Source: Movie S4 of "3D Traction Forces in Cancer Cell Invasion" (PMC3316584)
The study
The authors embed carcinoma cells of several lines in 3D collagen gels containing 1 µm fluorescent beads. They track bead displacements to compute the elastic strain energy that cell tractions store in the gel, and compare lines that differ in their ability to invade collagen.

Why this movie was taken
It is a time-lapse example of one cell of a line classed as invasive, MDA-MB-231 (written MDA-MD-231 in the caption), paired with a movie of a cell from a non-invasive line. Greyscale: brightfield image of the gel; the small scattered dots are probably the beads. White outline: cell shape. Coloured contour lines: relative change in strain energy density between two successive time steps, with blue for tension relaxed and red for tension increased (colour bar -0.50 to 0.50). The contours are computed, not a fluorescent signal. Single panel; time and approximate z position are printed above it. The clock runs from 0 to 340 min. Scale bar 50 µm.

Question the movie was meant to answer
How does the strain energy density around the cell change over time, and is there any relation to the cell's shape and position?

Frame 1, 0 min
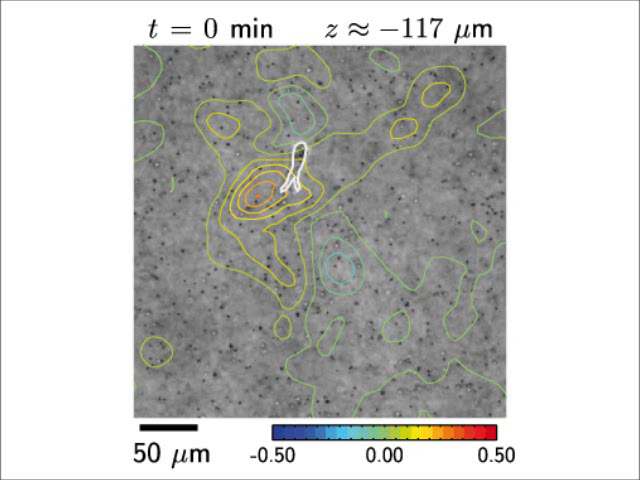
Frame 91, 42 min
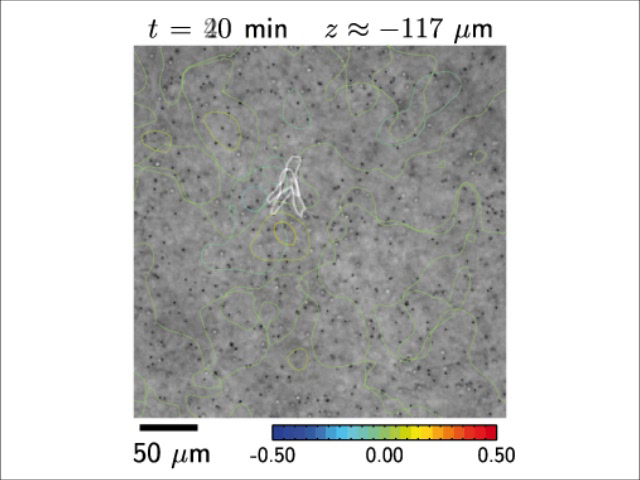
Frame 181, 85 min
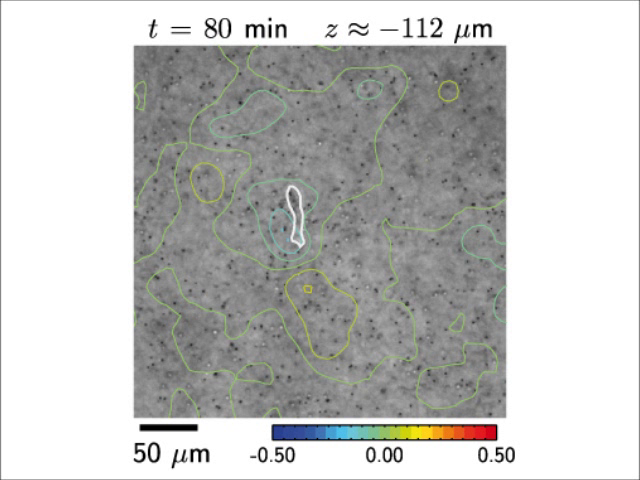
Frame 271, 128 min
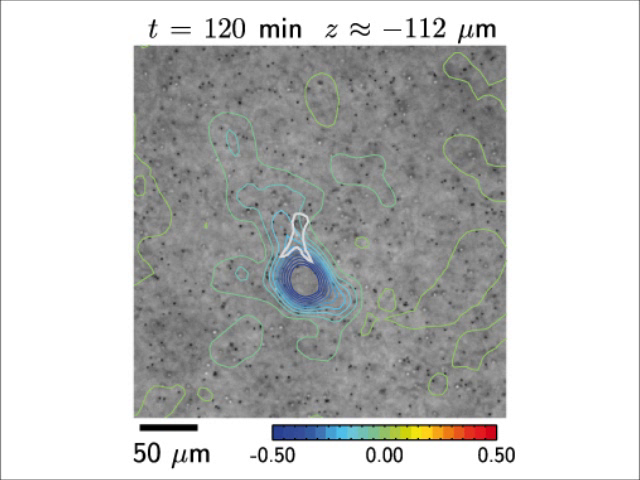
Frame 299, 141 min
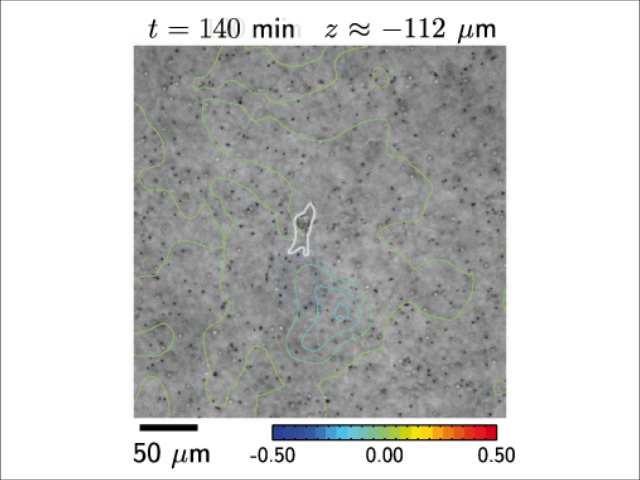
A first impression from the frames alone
The same gel patch loads at 0-20 min and again at 160-200 min, after the cell has moved away. Seen: the 0 min peak gain, the slight 40 min relaxation, the 160 and 180 min gains and the 200 min relaxation all lie within roughly 7-15 µm of one place in the gel, at similar depth labels (-117 to -125 µm). The notes treat the 160/180 min gains as sourceless patches off to one side and do not link them to the patch loaded first. Inference: the cell may have left a mechanical memory there, such as aligned, densified or taut fibrils that later carry weak pull from a rounded cell 50 µm away and may guide the process that extends that way by 200 min. Alternatives are a pre-existing stiff knot, a hidden cell or process out of plane, or a few poorly tracked beads that give error at a fixed place. Established: cell traction can permanently remodel collagen.

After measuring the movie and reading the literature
Same gel patch strained twice, probably by protrusion
In one cancer cell, a collagen patch strained at the start was mildly strained again nearly three hours later; a new arm of the cell fits two of the three late intervals, the first of them is unexplained, and no memory in the gel is shown.

This is one event in one cell, and three tests that a memory claim needs could not be run: a stress-free reference, fibril images, and a search in depth.

The movie follows a breast carcinoma cell in collagen; contours show where stored elastic energy rose or fell. A patch loaded at the start gained energy again while the cell sat rounded some 50 um away, and the first reader suggested the gel remembered the first pull.

The observation holds. Each map shows the change to the next step, so the events are 0-20 min and 160-200 min, with a loss at 200-220. The gel does not drift, and the five peaks lie 5-20 um apart, inside the 24 um bead spacing. Brightfield beads, measured independently, show the strain. Because the patch is close to the cell it often ranks high, so I compared it with other points at the same distance: 100th percentile at 0-20, 0th-65th from 20 to 140, 90th-97th from 140 to 220, 0th-34th afterwards. It stands out twice, with a gap.

The memory interpretation is not supported. The paper's figures outline the cell at both ends of each step. It is round at 180, has an upper-left process at 200, and has lost it by 220. The tip lies 24-34 um from the peaks. Beads converge between cell and patch at 180-200 (P=0.025) and reverse at 200-220 (P=0.028), but not at 160-180 (P=0.34), when beads beside the cell moved outward. So a protrusion fits two of three late intervals; the first may be an early stage of it, as the authors say strain often precedes shape, or rounding. Other directions round the cell do as well in 8-12% of cases, so the link is moderate.

Why the same place is untested. Treated as one event, landing there had a 7% chance, and 24% of directions hit some earlier peak. Reuse is ordinary: a second patch below this cell is reused, and in the A-431 movie one patch changes at six labels within 8 um beside a cell that never left. Strain left from the first pull is clear at 0-60 min but not distinguishable from other spots by 140-160. Permanent remodelling by this cell line is well documented (PMC5635002), and this movie can neither show nor exclude it.

Verdict: a real, weak recurrence in one cell, most likely protrusion traction (about 60%). The cytochalasin stack, fibril images and counts over many migrating cells would decide.

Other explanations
1. Retained strain (about 15%): energy is quadratic, so a patch never fully relaxed shows a larger change for the same pull. For: relative to t=240, patch strain (x1e-3) is 94-149 at 0-60 min against 17-59 elsewhere. Against: by 140-160 it is 59 and 46 against 25-71 elsewhere, so retention when reloading began is not shown.

2. Permanent matrix memory, aligned or stiffened fibrils (about 10%). For: MDA-MB-231 traction remodels collagen irreversibly (PMC5635002); the ring test picks out the same direction early and late. Against: no fibrils imaged; reuse is as tight beside a cell that never left. Not excluded: the reference is a later frame, not a stress-free gel.

3. Rounding or pushing by the cell body (about 5%, for 160-180 only, though it may add to the best explanation). For: outward motion beside the cell. Against: the contour peak lies about 50 um away.

4. Hidden second cell or out-of-plane process (about 5%). None seen in enlarged frames at eight times, but one plane per time only.

5. Bead error at a fixed place (about 5%). Against: brightfield beads show the strain, and the place is quiet at 220-240 (1st percentile) and 240-340 (24th-42nd).

Chance of coincidence: cell-centred random angles give P=0.013 for the five-label cluster, but the labels are not independent. As one event, 7% to land within 12 um of the first peak; 24% of the ring lies within 12 um of some earlier peak.

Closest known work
Nearest: PMC5635002 (opened in part): MDA-MB-231 traction irreversibly densifies and aligns collagen, with residual strain after cytochalasin D. Same line and matrix type; cell pairs there, one cell and no fibril image here. Left as new: only the single-cell, single-event recurrence at one patch, with cause untested.

PMC3316584 (source, opened): same data; strain ahead of protrusion stated, patch reuse not.

PMC8257581 (opened in part): cells leave footprints that guide later paths; MDCK on 1D/2D patterns with deposited proteins.

PMC9098560 (opened in part): time-resolved collagen displacement around bladder cancer cells, protrusions push, anchor, then pull; reuse not addressed in the passages read.

PMC4909212 (opened in part): MDA-MB-231 strain in collagen, rounded cells weaker and more isotropic, pushing and pulling at once; static.

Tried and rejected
Image drift and fixed-place bead error: rejected by measurement. Whole-field percentile as evidence of specificity: weakened, since the patch ranks high whenever the cell is near; replaced by the equal-distance ring test. Convergence as an explanation of all three late intervals: fails at 160-180. Hidden cell: none seen, not excludable in 3D. Whole-panel registration in a check discarded because static page elements were included. Patch strain against t=260 unusable (control spots up to 327); the t=220 reference broadly agrees with t=240, with a somewhat higher patch value at 60. Stress-free comparison impossible: that stack is not in the movie.

